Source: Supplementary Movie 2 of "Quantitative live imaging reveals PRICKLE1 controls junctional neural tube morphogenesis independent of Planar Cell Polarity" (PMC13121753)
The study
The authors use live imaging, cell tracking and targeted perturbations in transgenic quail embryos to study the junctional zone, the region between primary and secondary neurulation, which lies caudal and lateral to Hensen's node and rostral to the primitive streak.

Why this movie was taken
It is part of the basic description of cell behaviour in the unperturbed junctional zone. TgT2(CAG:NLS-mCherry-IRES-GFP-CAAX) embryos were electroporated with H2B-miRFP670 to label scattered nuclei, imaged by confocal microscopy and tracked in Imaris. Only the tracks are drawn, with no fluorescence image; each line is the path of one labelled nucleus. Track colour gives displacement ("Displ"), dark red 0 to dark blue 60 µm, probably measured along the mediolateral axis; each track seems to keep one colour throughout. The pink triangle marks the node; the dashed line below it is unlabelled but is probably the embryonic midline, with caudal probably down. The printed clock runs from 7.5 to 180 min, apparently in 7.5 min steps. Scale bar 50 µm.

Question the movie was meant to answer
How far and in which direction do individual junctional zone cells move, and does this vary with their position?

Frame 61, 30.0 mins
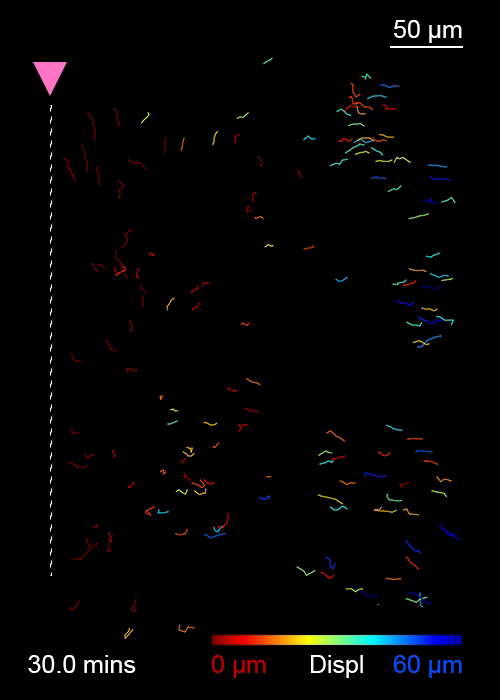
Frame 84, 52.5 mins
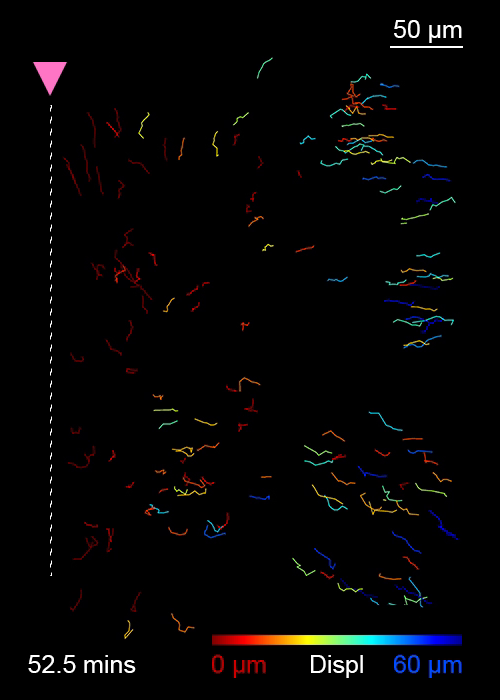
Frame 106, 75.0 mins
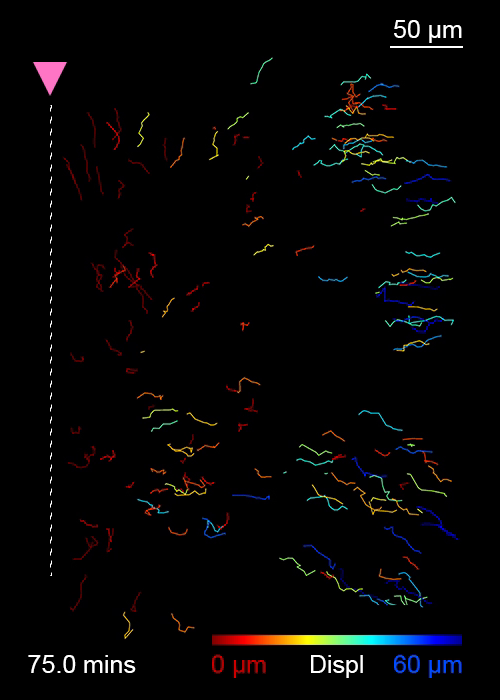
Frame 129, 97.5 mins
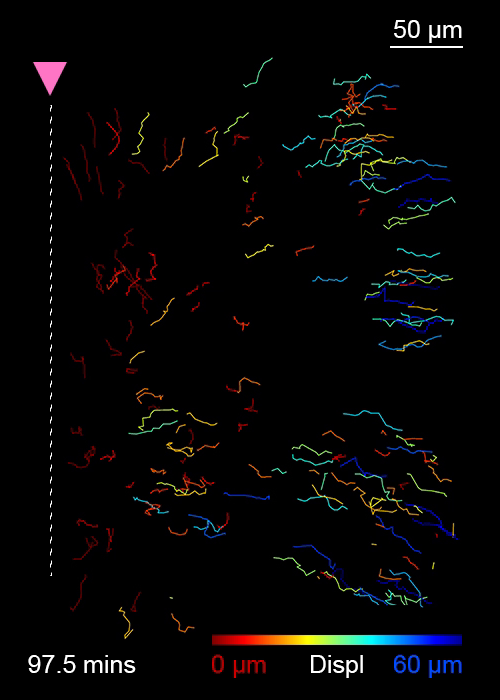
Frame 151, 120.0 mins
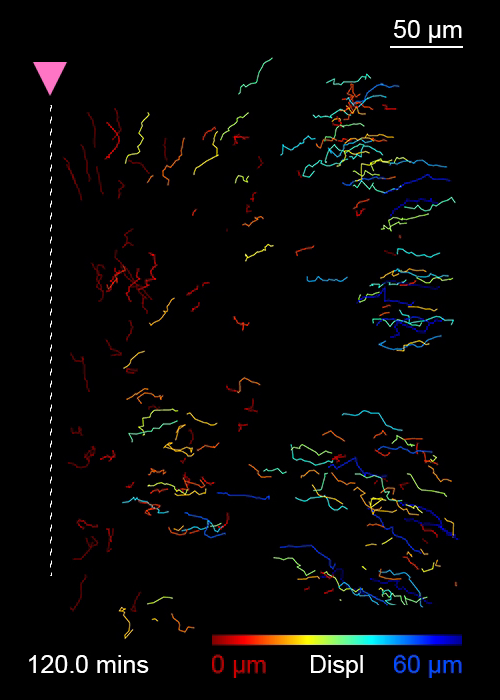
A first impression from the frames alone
Caudal cells at different distances from the midline turn caudally at similar times. Seen: early caudal-lateral paths slant medially and rostrally. Later, several mid-distance cells bend caudally. One long, straight medial runner bends between about 142 and 165 min, and a second high-scoring cell, farther lateral, bends at about 165-180 min, while a neighbour keeps going medially. Inference: cells at different distances turn within a short period. That fits a time-dependent change in tissue flow, such as passage of the node or onset of elongation, better than a fixed turning line. Few cells are involved, and a change in stage drift or registration could contribute.

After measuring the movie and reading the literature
Caudal cells turn tailward midway, one embryo only
In one quail embryo, cells in the tail half of the junctional zone first drifted headward and later tailward at every distance from the midline, but a control embryo, probably at a later stage, showed the opposite change, so a general timed switch is not supported.

The main limit comes first: the change does not repeat. In this movie 19 of 21 caudal cells followed through both periods shift from headward towards tailward motion; in the Movie S4 control only 3 of 17 do. Fig. 3 labels baseline tracks 5-7 somites and control/knockdown tracks 7-9, so that embryo is probably older.

Within this movie the observation holds. Paths rebuilt from the pixels added at each clock step show mean caudal-half motion going from 0.9 µm headward to 0.3 µm tailward per 7.5 min, in all four mediolateral columns. The two blue cells bend when the reader said. Only 8 of 42 long caudal tracks turn measurably, none turns back, and turns span 75-128 min without visible dependence on distance, a weak test. Timing is loose: a ramp fits as well as a step, and column step times run from 67 to 150 min.

Drift contributes: rostral cells shift too, 16 of 21, by about a third as much. But caudal motion relative to rostral cells, which moving the image cannot alter, goes from -1.44 to -0.49 µm per step, and in the same 42 cells the axial gradient goes from -0.70 to -0.18. The rotation-like term is unchanged. The frame-independent statement is that shortening along the axis fades. "Turning caudally" depends on the frame, and no extension is shown. That this is tissue strain is inferred; tilt, depth and the registration landmark are hidden. Cause is untested.

Other embryos argue against a timed onset of elongation. In the S4 control the gradient moves the other way, though it weakens again at the end. The knockdown panel jumps as a whole by amounts as large as the signal. In Movie S7, patch matching that recovers a known 2% stretch shows medial tissue shortening in 17 of 17 intervals from 60 to 315 min, weaker after 180 min but not ended. In Movie S1 the tail region moves caudally from the start without a step. Node passage cannot be tested because the marker is static.

The source shows these paths undated in Fig. 1e and pools direction in Figs 1g and 2e; Methods describe X and Z displacement. I found no timed rostrocaudal analysis there or in the papers opened.

Verdict: a real change in one embryo, better described by time than by a fixed line, with contrary evidence elsewhere. Axial shortening, seen at some time in three embryos, is the part worth remeasuring with somite registration.

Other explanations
1. Translational drift or registration residual as the whole cause (20%; as a contributor about 60%). For: the landmark for track registration is not stated; the rostral half shifts too (16 of 21); the knockdown panel moves as a whole by -1.93, +0.78, -1.46, -1.48, +1.08 in successive steps; S7 whole-field offsets reach several µm. Against: unequal caudal and rostral change; same-cell gradient change.
2. Elongation onset or node passage, the reader's preferred cause (10%). For: all caudal columns change. Against: late gradient still slightly negative; S4 control, probably later in stage, shows compression again; S7 keeps shortening to 315 min; S1 tail region moves caudally at about 20-29 px per half hour from 0 h without a step (coarse). Node passage untestable because the marker is static.
3. Fixed mediolateral turning line (5%). Against: turners lie from x 123 to 368 px. Not excluded for subgroups with n = 8.
4. Changed sample, depth or lost cells (10%). Against: 19 of 21 followed cells. For: depth is not drawn; stationary and retraced steps add no pixels, so are missed.

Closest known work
Nearest: PMC13121753 (source, opened): same tracks, convergence and pooled direction. Left as new: the timed change in rostrocaudal motion and the measured axial shortening, each from few embryos.
PMC11466625 (opened, keyword passages): chick axis elongation; convergence-dominated anteriorly, elongation-dominated posteriorly. Spatial pattern, not a timed reversal; PSM and axial tissue.
PMC8812687 (opened, keyword passages): node regresses while most node cells are left in the axis (live imaging HH5-9). Relative rostrocaudal motion, no timed turn of lateral cells.
PMC10177618 (abstract in search only): axolotl neural plate-derived PSM is pushed posteriorly, then turns anteriorly; other species and order.
Searches: checks. Dady 2014, cited by the source, was not found and not read, so absence from print is limited to what these searches reach.

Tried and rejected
Uniform drift as sole cause and rigid rotation: not sufficient here. Sharp common turn at 142-180 min: not supported; ramp fits equally and column step times differ. Strict turning line: not supported, weak test. Repeatable elongation onset: not supported by S4, S7 or S1. Fixed-effects model with position: biased, but its non-significant time term is reported. S4 paths are jagged and crowded, so linking is less certain. S7 is the medial zone only, patch correlation about 0.5, early intervals unusable. S1 shifts are coarse (every second frame is a duplicate).

